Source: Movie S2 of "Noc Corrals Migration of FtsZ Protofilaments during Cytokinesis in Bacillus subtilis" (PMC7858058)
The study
The authors grow B. subtilis at steady state in microfluidic channels and use time-lapse fluorescence microscopy to compare FtsZ, a cell division protein that forms a ring (Z-ring), in cells with and without Noc. Noc binds DNA and membrane and has been thought to take part in nucleoid occlusion.

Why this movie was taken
It shows the noc mutant (strain DK5820, noc::kan, also ΔepsH to prevent biofilm); a separate movie shows the wild type. Cytoplasmic mCherry is red and marks cell bodies; local dips in red along the cell axis were used to identify divisions. mNeongreen-FtsZ, expressed alongside untagged FtsZ, is green and looks yellow where it overlaps red. DNA is not labelled. Six horizontal rows of cells are visible, apparently separate microchannels. LB medium, 37°C; 100 frames over 200 min, one every 2 min. No scale bar or clock is visible.

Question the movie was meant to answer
Where is FtsZ in growing and dividing cells that lack Noc, what does its signal look like, and how does it change over time?

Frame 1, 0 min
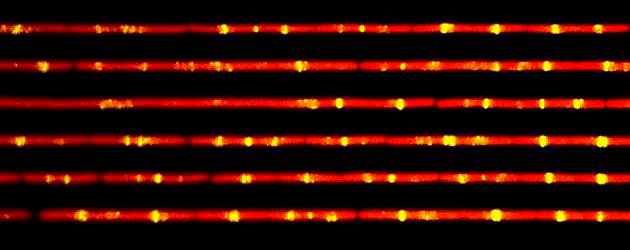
These noc-mutant *Bacillus subtilis* cells grow end to end as chains of rods in narrow channels, with fresh LB keeping growth steady. Each cell elongates, copies and segregates its chromosome, then divides. From other work, FtsZ polymerizes with GTP into short treadmilling filaments, which the membrane anchors FtsA and SepF tether and Z-ring-associated proteins bundle into a midcell ring that directs septum synthesis. The Min system disfavours assembly near poles, and Noc, bound to DNA and membrane, has been thought to keep rings off the chromosome. The movie asks where FtsZ goes, and whether it still condenses into rings that divide cells, when Noc is missing.

At the start the population is unsynchronized, and FtsZ is in at least two states. Many sites hold a compact, bright mNeongreen-FtsZ band across the cell width, as expected of a Z-ring. Elsewhere FtsZ lies in dimmer, grainy clusters spread along the axis, some beside a bright band; these are probably filaments not yet condensed, or remnants of disassembling rings. Only a few clear mCherry dips mark completed or near-complete divisions, so many bands probably sit in undivided cytoplasm. With DNA unlabelled, I cannot say whether the clusters overlie nucleoids.

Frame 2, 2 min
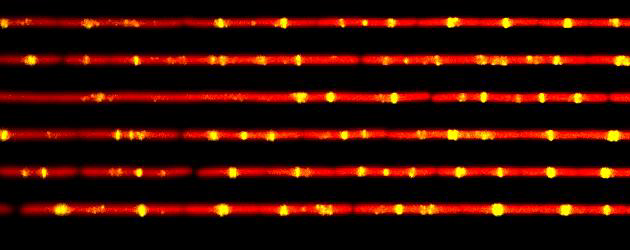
FtsZ without Noc can still gather from scattered assemblies into ring-like bands, and at some sites it does so within one 2-min interval. In the fifth channel, a grainy FtsZ cluster becomes a compact band across the cell while a broader patch nearby tightens and brightens. Some of the earlier clusters were therefore ring precursors, probably treadmilling filaments being bundled together. Between those two sites, a small focus narrower than the cell disappears. It was probably the last remnant of a constricted ring, whose freed subunits could join neighbouring assemblies, though exchange cannot be tracked here.

Condensation is not synchronous: in the fourth channel, a diffuse cluster beside a bright band stays spread out. Growth meanwhile carries established bands apart by roughly 4–5% of their spacing, as expected of cells doubling in about half an hour, while they largely keep their order along the chain. The mCherry gap between two cells in the fifth channel deepens, so these sisters are already separate bodies. One interval cannot show whether they are parting for good or only being jostled along the channel.

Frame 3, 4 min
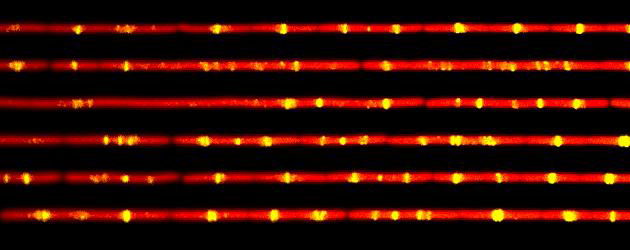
FtsZ is handing over from finishing rings to new ones. In the first, fourth and fifth channels a small, narrow focus shrinks or dims about midway between two larger FtsZ assemblies, and in the fourth one of those flanking assemblies also brightens. The likely reading is that the middle focus is a mother-cell ring closing at the septum while FtsZ already collects at the daughters' future division sites. No clear mCherry dip is visible at these foci, so completed division is not shown. Subunits released there probably feed the neighbours.

Condensation continues without Noc: a loose cluster near one end of the first channel tightens into a band, as does another in the fourth. It is not uniform, though. In the second channel several assemblies remain spread along the axis, and one fairly compact site now looks broken into smaller pieces. In the fourth, a thick band that had looked merged at 2 min shows two lobes again, as it did at the start. Its filaments are probably only partly bundled, perhaps as two adjacent rings or a short helix.

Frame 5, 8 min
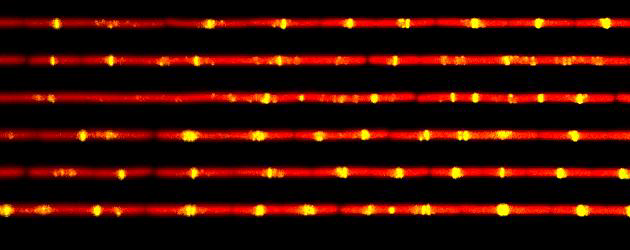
FtsZ completes the handover suggested at 4 min. The small foci between larger assemblies in the first and fifth channels vanish, followed by two in the fourth, while their flanking assemblies persist or tighten. This fits constricted mother-cell rings disassembling and daughter rings maturing, although mCherry does not yet show clear dips there. Sister sites need not mature together: beside another focus that fades away in the fifth channel, one flanking cluster becomes a compact band and the other remains grainy. In the third channel, a ring-like band shrinks to a small focus as diffuse FtsZ spreads nearby, perhaps an earlier stage of handover.

In the second channel, one cluster condenses into a band, but elsewhere brightness shifts between neighbouring assemblies and a tightened patch loosens again. Condensation there is therefore reversible, probably because nearby filaments compete for subunits before one ring stabilizes. Lack of Noc might favour such competition, but that needs the wild-type comparison.

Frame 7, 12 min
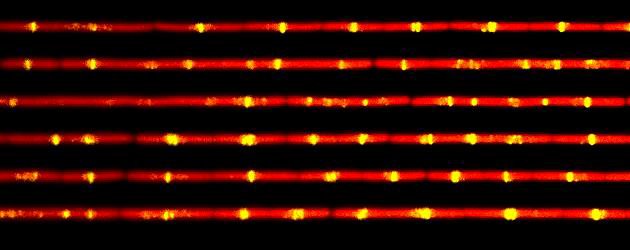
FtsZ's shrinking foci can now be tied to division itself. In the third channel, the small focus that had formed from a ring by 8 min disappears by 10 min, and a dip in mCherry opens at the same place along the chain and deepens by 12 min. This supports the earlier reading: the ring constricts, leaves the finishing septum, and cytoplasm is then excluded there. Three more full-width bands in that channel have narrowed to foci, with grainy FtsZ accumulating on either side, probably at daughter sites. In the sixth channel another focus fades out while its flanking assemblies tighten or brighten, though no clear dip is visible yet.

A paired band in the fourth channel coalesces into one thick band, so lateral bundling probably joined two parts of an immature ring. Its neighbour stays loose, and a grainy cluster in the fifth channel does not condense, so maturation without Noc remains uneven in timing.

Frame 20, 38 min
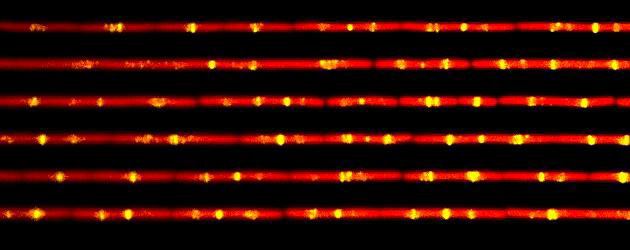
The FtsZ cycle now runs to completed division, repeatedly, without Noc. In the third channel, the three foci seen at 12 min vanish within about 4–6 min. An mCherry dip of at least a fifth is present at each site by 18–20 min and reaches about 40% by 22–24 min. Shrinking foci there were therefore closing division rings. FtsZ leaves at about the time the dip first appears; the exact order is hidden, because overlaid FtsZ signal also brightens the mCherry display. In other work on this species FtsZ likewise disappears at roughly the moment the septum completes (PMC13599486).

The waiting stage is longer than closure. Single rings in the middle of the first and fourth channels stay compact from 12 to about 30 min, then shrink to small foci by 38 min, with new FtsZ assemblies on both sides. Stable bundling, and probably recruitment of septal wall-synthesis enzymes, precedes this rapid constriction.

In the fifth channel, a shallow dip becomes a wide gap between rounded poles by 16 min: already divided cells part, probably after autolysins cut their shared wall. Growth carries the outer cells out of view, so bands here are not the same rings by position. Spread FtsZ persists in the second channel, showing continued uneven maturation.

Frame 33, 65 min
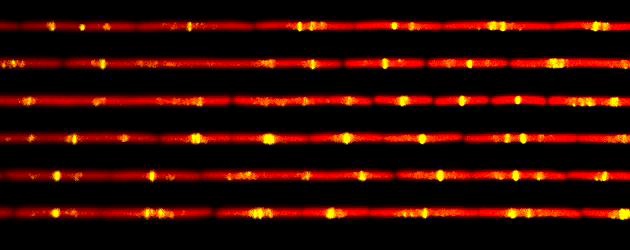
Without Noc, FtsZ keeps completing divisions, but neighbouring cells differ widely in how tightly they gather it. In the second channel, the focus that lay between two assemblies at 38 min vanishes within minutes and an mCherry dip opens there. In the right-hand daughter, FtsZ stays a compact ring for about 20 min, then narrows by 65 min while grainy FtsZ appears on both sides: the next handover begins.

In the third channel, short cells each hold one central ring, whereas a longer cell beside them keeps several adjacent bands that spread rather than merge as it elongates. Lateral bundling there is probably failing to settle on one site.

In the fourth channel, a ring compact at 53 min gains side clusters, and by 65 min one of them is a second band close by. Filaments may be moving out of the first ring to seed new sites, though fresh assembly from cytoplasmic FtsZ would look similar.

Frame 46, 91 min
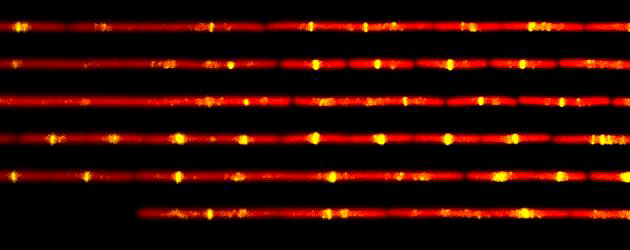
Without Noc, several cells pass FtsZ from a closing ring to both daughter sites and finish dividing. In the second channel, a ring narrows to a focus between two weak clusters by 77 min. By 83 min the focus is gone, each cluster is a compact ring, and an mCherry dip separates them. The fourth channel repeats the handover, ending with a row of single, fairly regularly spaced rings, but its dips stay shallow at about 15%. Daughters there may be septated yet still joined as a chain, or simply less sharply resolved. Rapid maturation as the old ring vanishes suggests that released subunits feed the new ones.

The close second band seen there at 65 min now looks like a daughter site: its neighbour closes while it persists. It then spreads into several bands by 91 min, so a site can be occupied without staying condensed.

In the third channel, a long cell's off-centre ring loosens after 73 min; a narrow band reappears near the same relative position by about 81 min, wavers, and is there at 91 min. Meanwhile the cell grows by a little over a third without visibly dividing, so growth continues while ring assembly stalls. In the sixth, previously divided cells part and the outer group leaves.

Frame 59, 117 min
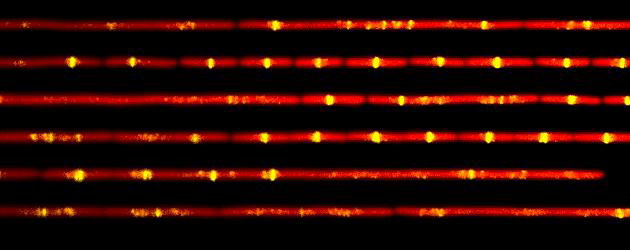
Without Noc, FtsZ completes another round of handover in most second- and fourth-channel cells. Their rings narrow while clusters gather on both sides, then vanish by about 101–111 min in the second and 109–115 min in the fourth. By 117 min mCherry dips, deep in the second channel but shallow in the fourth, separate rows of short cells, most with one compact ring, roughly 20–40 min after the previous handover.

In the third channel, two off-centre rings also close, including the long cell's narrow band I described as stalled at 91 min: it was delayed, not abandoned. That cell divides unequally. The short daughter tightens one central ring, while its sister, nearly three times as long, keeps one narrow band near its other end and otherwise holds FtsZ in spread, grainy bands. Greater length probably leaves filaments more possible sites to compete for.

FtsZ can also leave a ring without visible division. In a long fifth-channel stretch, one ring disperses between 99 and 105 min as spread FtsZ nearby condenses; by 113 min that ring loosens too. No dip opens at either site, so subunits probably redistribute between unstable sites as growth continues.

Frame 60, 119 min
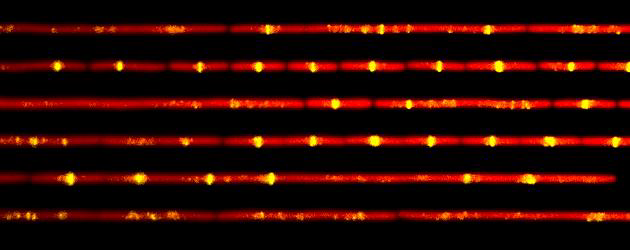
FtsZ re-condenses in the long fifth-channel stretch where rings had been loosening without division. A dim cluster of two pieces near the chain's free end becomes one thick, bright band within 2 min. Its neighbour also tightens, but toward one side of its previous cluster, so the distance between them grows more than elongation alone should give. Each site is therefore a zone within which FtsZ can settle at slightly different positions. Treadmilling filaments probably bundle wherever enough of them meet. No mCherry dip opens here, so division has not followed.

The reverse happens elsewhere: a bright cluster in the outermost first-channel cell spreads into dimmer grains, and a sixth-channel cluster loosens. Most single rings in the short cells of the second and fourth channels persist, although one fourth-channel ring broadens into two lobes. Without Noc, assembly still succeeds, but unsettled sites keep gathering and losing FtsZ, probably until enough bundling and septal-protein recruitment stabilize one.

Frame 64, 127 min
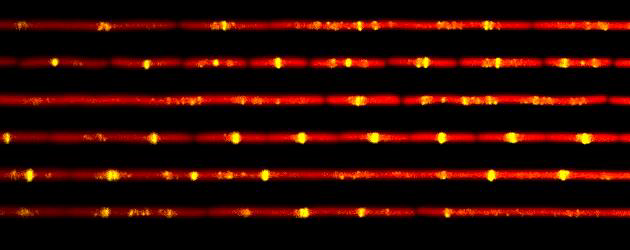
FtsZ begins the next handover in the short second-channel cells, about 25 min after their previous rings closed. One ring shrinks to a focus that is fading by 127 min while clusters on both sides brighten. In other cells the ring narrows or grainy FtsZ gathers beside it. The fourth channel lags: its rings stay compact, and the two-lobed one had merged again within 2 min, so that split was only temporary. In the third channel, the long cell's off-centre ring also closes to a faint focus flanked by clusters, though no clear mCherry dip is visible there yet.

In the sixth channel, FtsZ that stayed spread until about 123 min condenses into several bands within 4 min, probably because bundling is cooperative once enough filaments meet. The two bands that tightened near the fifth chain's free end persist without visible division, whereas a weaker band beside them brightens by 125 min and then dims. Without Noc, some sites therefore stabilize while others remain reversible.

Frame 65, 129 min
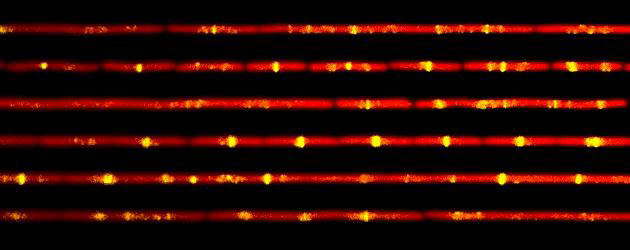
FtsZ's two fates diverge further within 2 min: constricted rings finish disassembling, while unsettled sites keep trading brightness. In the second channel, two small closing foci fade away between their flanking clusters. The flanking clusters persist, one as a compact bright band, which fits handover to daughter sites; mCherry is only beginning to dip where the foci were. Most fourth-channel rings stay compact; one broadens into two lobes, a change that was temporary before.

In the third channel, the long cell beside the chain's widest gap gathers part of its spread FtsZ into a narrow band and another compact band nearer its pole, while the rest stays grainy. Its short neighbour's ring loosens. In the sixth, two of the bands condensed by 127 min loosen again while one between them brightens, so that collective condensation was not yet stable maturation. Probably, weakly bundled filaments keep exchanging subunits; whether missing Noc causes this needs the wild type.

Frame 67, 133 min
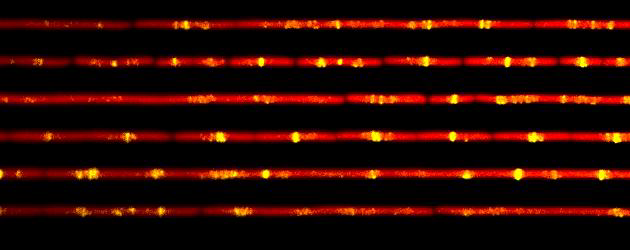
FtsZ's departure is again followed by visible indentation between cells, now in two cells lacking Noc. In the second channel, an mCherry dip opens by 133 min between two FtsZ clusters, where one of the foci lost by 129 min had been. In the third, a dip opens beside the long cell's short daughter, at the closing ring described at 127 min. This repeats the unequal outcome seen at 117 min: the short daughter holds one compact ring, while its longer sister keeps FtsZ in several bands. There, a narrow band dissolves by 131 min and another appears nearby by 133 min, so positioning remains reversible.

In the fifth channel, a small focus between two assemblies vanishes within 2 min, probably completing closure, although only a shallow mCherry dip of about 15% is left there. Farther along, one cluster brightens and then disperses while a neighbour strengthens, consistent with exchange through the shared FtsZ pool. Several fourth-channel rings gain grainy FtsZ alongside, perhaps starting their delayed handover.

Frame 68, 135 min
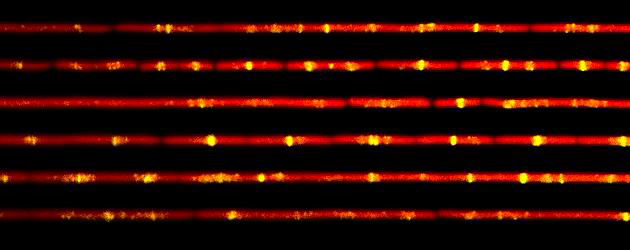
FtsZ keeps cycling through the same two states without Noc. In second-channel cells the handover advances: a bright narrow focus between two grainy clusters vanishes while the clusters persist, and an mCherry dip of about a third now marks the place. Farther along another focus shrinks to a speck between two larger assemblies, where no clear dip is visible yet. Both are probably rings disassembling as their septa finish.

Unsettled sites instead redistribute FtsZ. In the fifth channel, a weak cluster beside a stable ring brightens and splits into a grainy patch and a narrow band, while the compact band on its other side dims and loosens. Because no dip separates these sites, they may compete for one subunit pool. The sixth channel shows similar trading, one spread cluster fading as its neighbour brightens.

In the fourth channel, one ring absorbs or loses its grainy flank and tightens, while another splits into two lobes. Grainy flanks there fluctuate between frames, so a single frame cannot say whether a handover has begun.

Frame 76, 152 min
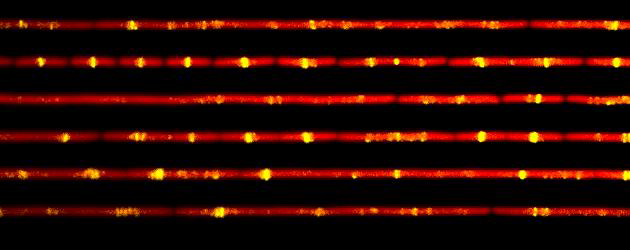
Without Noc, several fourth-channel cells make their delayed handover. Three compact rings shrink in turn to small foci between two FtsZ assemblies. The first two are gone by about 145 and 147 min and the third is a fading speck by 152 min, while the flanking clusters condense into daughter rings. In the best-resolved cell this takes about 8 min, and a shallow mCherry dip of 15–20% remains where the first two rings closed. A fourth ring, two-lobed at 135 min, instead spreads into several bands by 152 min.

The second channel is a step ahead: an mCherry dip now lies where the 135-min focus disappeared, within a row of short cells each holding one ring, while rings farther along are closing.

In the fifth channel, the ring I called stable shrinks to a small focus at 143 min and is gone by 145 min as a flanking cluster brightens, so the "trading" beside it may have been handover beginning. Division is not confirmed there without a clear dip.

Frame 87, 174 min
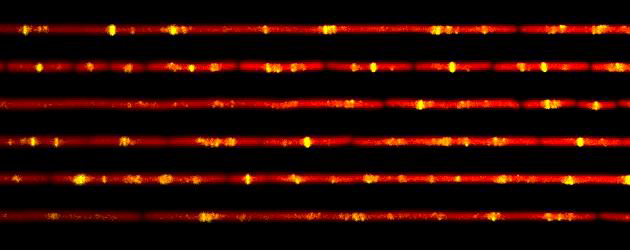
Without Noc, FtsZ carries one off-centre third-channel division from ring to visible indentation. The ring is compact at 156 min, narrows by 160 and is a small focus at 162–164, while FtsZ is already banding on one side. By 166 min the focus is essentially gone, both daughters hold FtsZ clusters, and mCherry at the site is already down by about a quarter; it is down by about 40% at 170 and 55% at 174 min. Closure takes about 10 min, and the indentation shows as FtsZ leaves and then deepens over roughly 8 min. The daughters are unequal, the longer one again holding the broader FtsZ assembly. In the fifth channel a long-lived ring closes in the same way by about 166 min, and a shallower dip follows between its daughter clusters.

Second-channel cells, mostly with single rings until about 162 min, begin another handover, with one ring now a focus between two clusters.

Two neighbouring fourth-channel rings, both compact at 152 min, diverge: one stays tight, whereas the other spreads into grains after 166 min without first shrinking to a focus. That looks like unbundling rather than constriction, so compactness alone does not commit a ring. The multi-band stretch beside them elongates and rearranges its bands, still without a dip.

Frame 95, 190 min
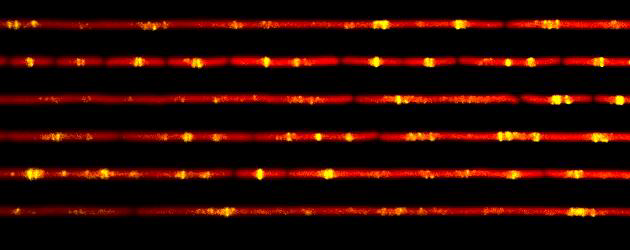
Without Noc, FtsZ remains able to complete division while neighbouring sites stay unsettled. In the second channel, the 174-min focus fades by about 182 min, an mCherry dip deepens there through 184–188, and both daughter clusters persist, one tightening into a compact ring. Farther along, another focus disappears by about 186 min between what become two rings, and a shallow new dip, nearly a third deep, separates them by 190 min.

In the fourth channel, one ring goes from full width to a small focus in about 4 min as a daughter ring condenses beside it. The ring that had stayed tight follows by 188–190 min, shrinking between new clusters. Its dispersed neighbour gathers into two separated bands; the dispersal I read as unbundling may therefore have been a diffuse route to two new sites, without visible division.

In the third channel, the longer daughter's band alternately loosens and narrows within a broad grainy zone, whereas grainy FtsZ at two first-channel sites matures into thicker, brighter bands. Local bundling probably decides which assemblies persist.

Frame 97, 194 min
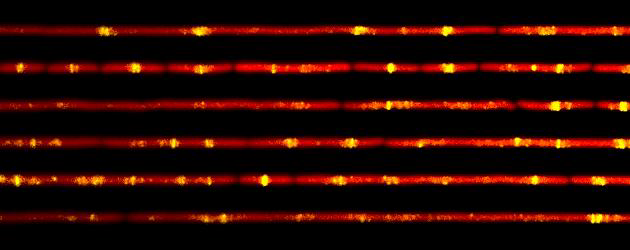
FtsZ completes the closing phase in several noc-mutant cells, while unsettled sites keep switching between bundled and spread states. In the second channel, the shallow mCherry dip between the two new rings deepens by 194 min, confirming that the focus lost there was a closing ring. The next cell's focus shrinks between a grainy cluster and a ring. In the fourth channel, the focus closing at 190 min is a speck by 192 and gone by 194, as its flanking clusters tighten into daughter rings; only a shallow dip shows there, as at other closed sites in that channel.

Toward the outer part of the first channel, where cells look dimmer, two loose clusters also become compact bands. In the fifth, however, a compact ring loosens into grains, and another cluster tightens at 192 min, then spreads by 194, while a third becomes a narrow band. Such fast reversal suggests weakly bundled treadmilling filaments without stable septal machinery. Thus, even without Noc, rings mature and divide cells, but compactness can be temporary.

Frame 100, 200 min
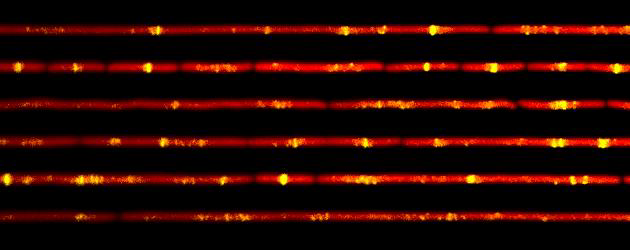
FtsZ in the noc mutant ends the movie as it began, with rings finishing division beside assemblies that form and fall apart within minutes. In the second channel, the closing focus shrinks to a speck and is gone by 198 min. One flanking cluster becomes a compact ring, while the other tightens and then turns grainy again. A shallow mCherry dip of about a quarter is opening between them at 200 min, so indentation follows within 2 min of FtsZ's loss.

Of the two first-channel bands that tightened by 194 min, the outer disperses into dim grains while its neighbour stays compact. In the fifth channel, one compact band widens and becomes two adjacent bands by 200 min, without a dip between them, as a grainy cluster farther along condenses. Two fourth-channel assemblies brighten into thick bands, one two-lobed. Treadmilling filaments probably bundle locally and reversibly until septal machinery stabilizes them.

Thus, Noc is not required for FtsZ to form rings that complete division. Whether its absence increases the instability requires the wild-type comparison; without labelled DNA, nucleoid overlap remains unknown.

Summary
Cells lacking Noc grow (doubling in about 35 min) and divide repeatedly for 200 min, so FtsZ must keep building, closing and relocating rings. At successful sites, grainy FtsZ gathers into a compact band, probably by bundling of treadmilling filaments. Well-followed rings last roughly 30–50 min, then narrow to a focus and vanish within about 4–10 min while FtsZ collects on both sides. In the second and third channels an mCherry dip of at least a fifth then shows within 0–6 min, usually 2 min or less, and deepens over the next several minutes; the flanking assemblies become daughter rings. The third channel shows this at 8–24 and 156–174 min and the second at 77–91, 97–117 and 127–152 min. The fourth channel makes the same handovers, but most of its dips stay at 15–20%.

Other sites stay unsettled: bands loosen, split or re-form within minutes, especially in long stretches (third channel, 53–91 min; fifth, 99–119 min). A loosened site can still succeed, as the third channel's delayed off-centre ring did by 115 min. Both behaviours persist to 200 min.

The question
Without Noc, FtsZ occurs as compact bands across the cell, small closing foci and grainy patches or multiple bands along the axis. It moves between these states as rings mature, close and give way to daughter sites, but also spreads without visible division.

The movie answers location, appearance and change over time clearly at this resolution. Frames at 8–24, 77–91 and 156–174 min show the cycle; 119 min contrasts single rings in short second-channel cells with spread FtsZ in other channels. Alone it cannot assign the spreading to missing Noc, but the paper's wild-type movie (Movie S1) does look different. Wild-type cells grow only slightly faster (about 32 min), yet each channel shows about ten mCherry dips rather than five, and about 1.3 FtsZ peaks between dips rather than about 3. Broad FtsZ clusters make up about 1% there and about 10% here. FtsZ spreading is thus more common in this noc strain, though two movies cannot prove the cause and dips are harder to see in some channels. Occupancy over nucleoids needs labelled DNA.

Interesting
1. Grainy FtsZ often appears beside a ring before or during its closure (fourth channel, 53–65 and 135–152 min). Filaments may move out of the old ring, or assemble afresh; Noc might normally restrain such movement. The pattern is well supported, the source uncertain. Photoconverting ring FtsZ and tracking it in both strains would test this.

2. FtsZ's last focus and the first mCherry dip come very close together (third channel, 166 min: focus nearly gone, dip already a quarter deep). Their exact order is hidden, because overlaid FtsZ also brightens the mCherry display. Other work places FtsZ's disappearance near septum completion (PMC13599486), while indentation and separation follow as a distinct remodelling step (PMC7078482). Persistently shallow dips in four channels could be septated but unseparated cells, or poorer resolution. A membrane dye and photobleaching of mCherry across the septum would time compartment closure.

3. Off-centre divisions in the third channel (by 117, 133 and 174 min) leave longer daughters with broader or multiple FtsZ assemblies. Length may increase competition between sites, or poor ring assembly may lengthen cells. Confidence is low, with few cells. Measuring length against later ring persistence, with labelled nucleoids and altered FtsZ levels, would help.

